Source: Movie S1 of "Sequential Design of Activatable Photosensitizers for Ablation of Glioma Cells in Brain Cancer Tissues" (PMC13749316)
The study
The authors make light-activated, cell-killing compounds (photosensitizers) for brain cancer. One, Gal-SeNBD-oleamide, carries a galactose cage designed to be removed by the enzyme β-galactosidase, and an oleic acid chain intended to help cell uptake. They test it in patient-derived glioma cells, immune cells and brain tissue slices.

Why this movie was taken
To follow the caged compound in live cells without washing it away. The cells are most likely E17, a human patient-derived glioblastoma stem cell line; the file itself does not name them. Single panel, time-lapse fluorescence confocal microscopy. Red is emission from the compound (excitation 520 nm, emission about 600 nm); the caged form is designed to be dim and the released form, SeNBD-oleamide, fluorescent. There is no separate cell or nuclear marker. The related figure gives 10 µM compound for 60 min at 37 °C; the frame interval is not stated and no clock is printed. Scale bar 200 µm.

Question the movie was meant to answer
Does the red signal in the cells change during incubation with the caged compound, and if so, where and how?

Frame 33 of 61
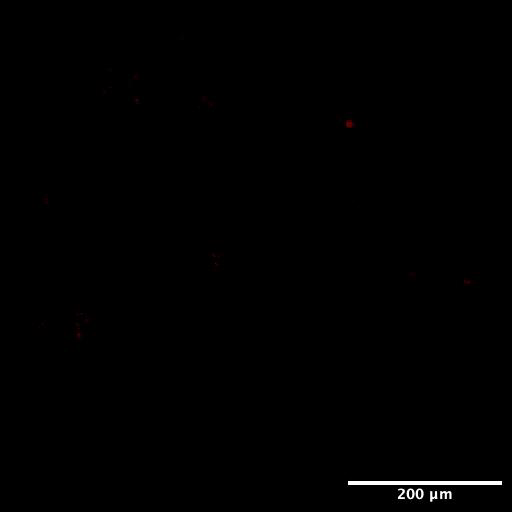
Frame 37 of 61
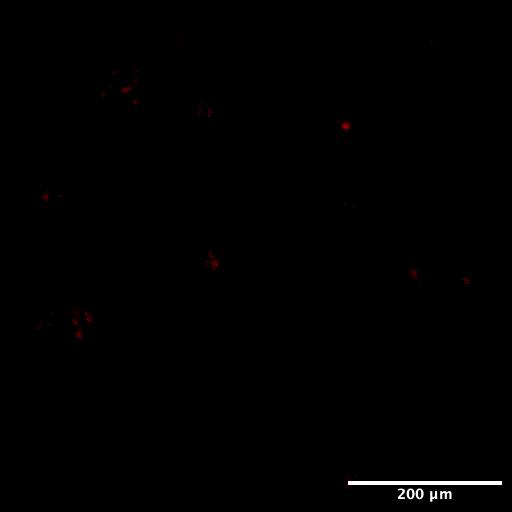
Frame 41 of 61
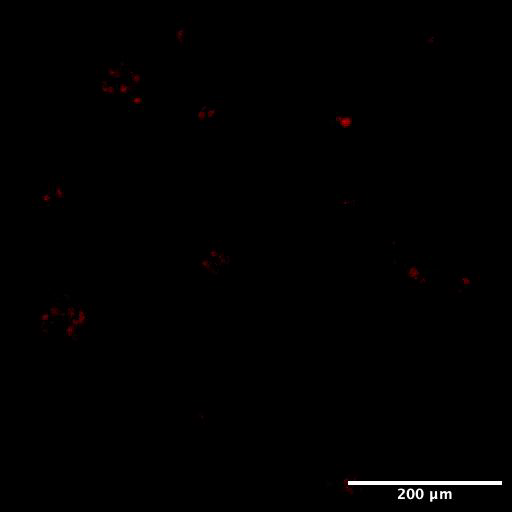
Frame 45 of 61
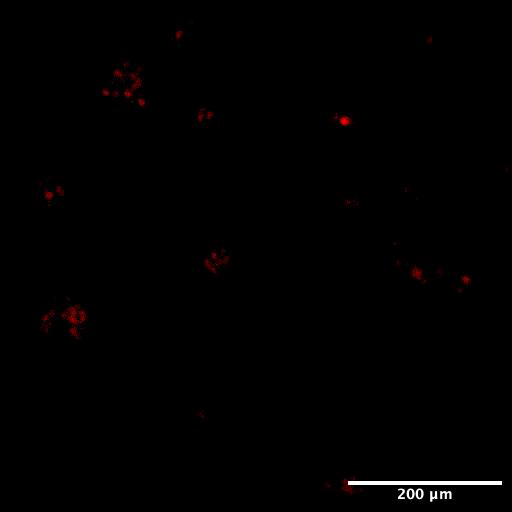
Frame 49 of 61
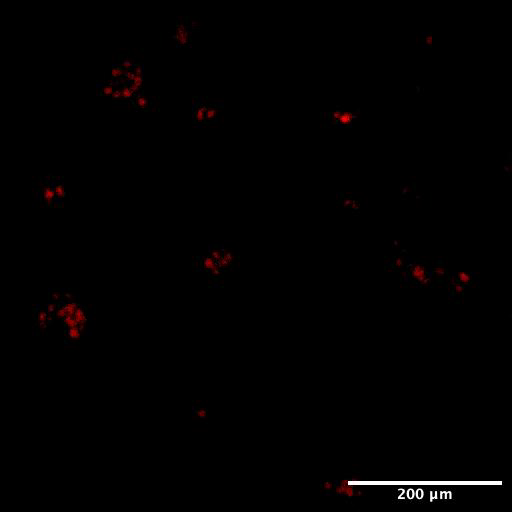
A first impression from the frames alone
Time of first detection does not predict how fast a cell or group gains signal. Seen: the weak site below the brightest body is already traceable around frames 34-37 yet is still faint at frame 61. The bottom-edge group is barely visible before about frame 40 and ends among the brighter groups. Known: reporter brightness depends on precursor entry, enzyme level, retention and depth. Inference: a shared kinetic curve shifted in time does not explain this easily. Cells seem to differ in rate or capacity as well as delay, for example one cell limited by β-galactosidase and another by uptake or efflux. Group size and focal depth could also produce the crossing, and the black cutoff blurs onset. If real, the rate for each cell would matter more than onset for which cells receive a lethal photosensitizer dose.

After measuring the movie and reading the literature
Cell groups seen earlier usually brighten more
In this one movie, of 86 pairs of cell groups with different start times, the earlier-seen group gained drug signal faster in 74 and ended brighter in 77, partly because bigger groups show first; for single bright bodies, start time predicts the later rate of brightening only weakly, and the file cannot show why.

The caged photosensitizer lights up tumour-cell clusters from about frame 25 onward. The first reader proposed that when a cluster becomes visible says little about how fast it gains signal, contrasting an early but slow site below the brightest body with a late but fast bottom-edge cluster.

What could not be tested comes first. There is no enzyme stain, always-on dye, z-stack or second movie, so no cause can be assigned.

The named contrast fails. The bottom cluster and the weak site are detected together at the lowest cutoffs, and the bottom cluster leads at every higher one and stays ahead from frame 34. It looked late because it was dim and partly under the scale bar. Across 14 clusters the earlier one ends brighter in 77 of 86 pairs and has the faster late slope in 74 of 86, rho -0.87 and -0.84.

This is a relation of total signal, not a kinetic law. Controlling for area leaves rho between -0.48 and +0.20. Post-onset slope per final lit area gives +0.77, and fractional late gain gives +0.70. Larger, brighter clusters cross the black cutoff first and add more signal.

For individual bright bodies the reader is partly right. Onset predicts the endpoint (rho about -0.6) but later rate only weakly: -0.22 for 48 bodies in fixed windows, -0.28 for 26 linked tracks. Bodies differing only in amplitude would give about -0.95 in simulation. Fitting delay and amplitude per body beats either alone. That fits real cell-to-cell differences, but bodies move, overlap and change focus, and early and later rates of the same body agree only at 0.40. Where the mismatch lies depends on the tracking: fixed windows place it in clumps, linked tracks in small sites. I therefore make no claim about location.

Onset itself is poorly defined here, since the early background is exactly zero and dim cells emerge as compression blocks.

The paper reports a progressive increase, and the passages found give no per-cell onset or rate. About 97% of E17 cells stain, and neighbours differ visibly in a light-induced ROS dye. Variation in single-cell uptake rate and capacity is already known for daunorubicin. The headline is wrong for total group signal; what remains is an ordinary, unexplained spread among bodies.

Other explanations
1) Onset unrelated to gain. For: bodies, rate rho -0.22 (n=48) and -0.28 (n=26); group peak late slope -0.28. Against: groups -0.84, endpoint of bodies about -0.6. About 5% for group totals; open for body rates.
2) One curve shifted in time. For: area-normalised groups favour shift over scale (BIC 1827 against 2004); positive fractional late slope is what a late starter on one decelerating curve gives. Against: bodies favour scale (17413 against 18178); delay plus amplitude fits best everywhere (16785), though residuals are correlated in time. About 15%.
3) Crowding, motion or focus cause the body mismatch. For: centroids move up to about 8 px; first-8 against next-8 frame rates agree only at 0.40. Against, and inconsistent: fixed windows put the mismatch in the four large clumps (0.01 against -0.48 in small sites), but linked tracks put it in small sites (-0.08, n=12, against -0.53, n=14, in clumps). I therefore drop any claim that clumps are special. About 45%.
4) Saturation. Against: unsaturated bodies give -0.12, n=41. About 5%.
5) Some cells enzyme-limited, others uptake- or efflux-limited. No test possible here. Cannot tell.

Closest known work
Nearest opened: PMC13108144, daunorubicin in single leukemia cells; uptake rate constant varies fourfold and plateau 1.8-fold among five cells. Same: cells differ in rate and in capacity. Differs: always-fluorescent drug, leukemia, retained cells. Left as new here: only that a caged dye in E17 shows a weak onset-rate link for bodies.
PMC13628624 (opened): onset and duration separated in single bacteria under photodynamic treatment; damage reporter, not uncaging.
PMC9490748 (opened): galactose-caged photosensitizer in U-87MG, brighter at 4 h than 30 min; no per-cell kinetics in passages read.
PMC8429424 (opened): SPiDER-bGal, 10 cells, one time point.
PMC4882035 (opened): lysosomal glycosidase probes, no single-cell onset or rate in passages read.
PMC5574961 (opened): per-cell fluorescence rate constants, confocal.
PMC13118389, PMC11336962 (not opened; abstracts): other beta-galactosidase photosensitizers.

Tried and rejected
My own earlier idea that the weak onset-rate link is confined to crowded clumps: true for fixed windows, reversed with linked tracks, so dropped. Chroma loss: luma gives the same group result. Several thresholds, faint sites added, edge groups dropped: same. Positive control: simulated amplitude-plus-cutoff bodies are recovered at -0.95 to -0.97, but without motion or crowding. Odd/even rate reliability of 0.97 is inflated by interleaving; first-8 against next-8 is 0.40. Saturation excluded. Repeated frames: only black early frames. Only 26 of 59 linked tracks were usable. No rate per minute can be given.

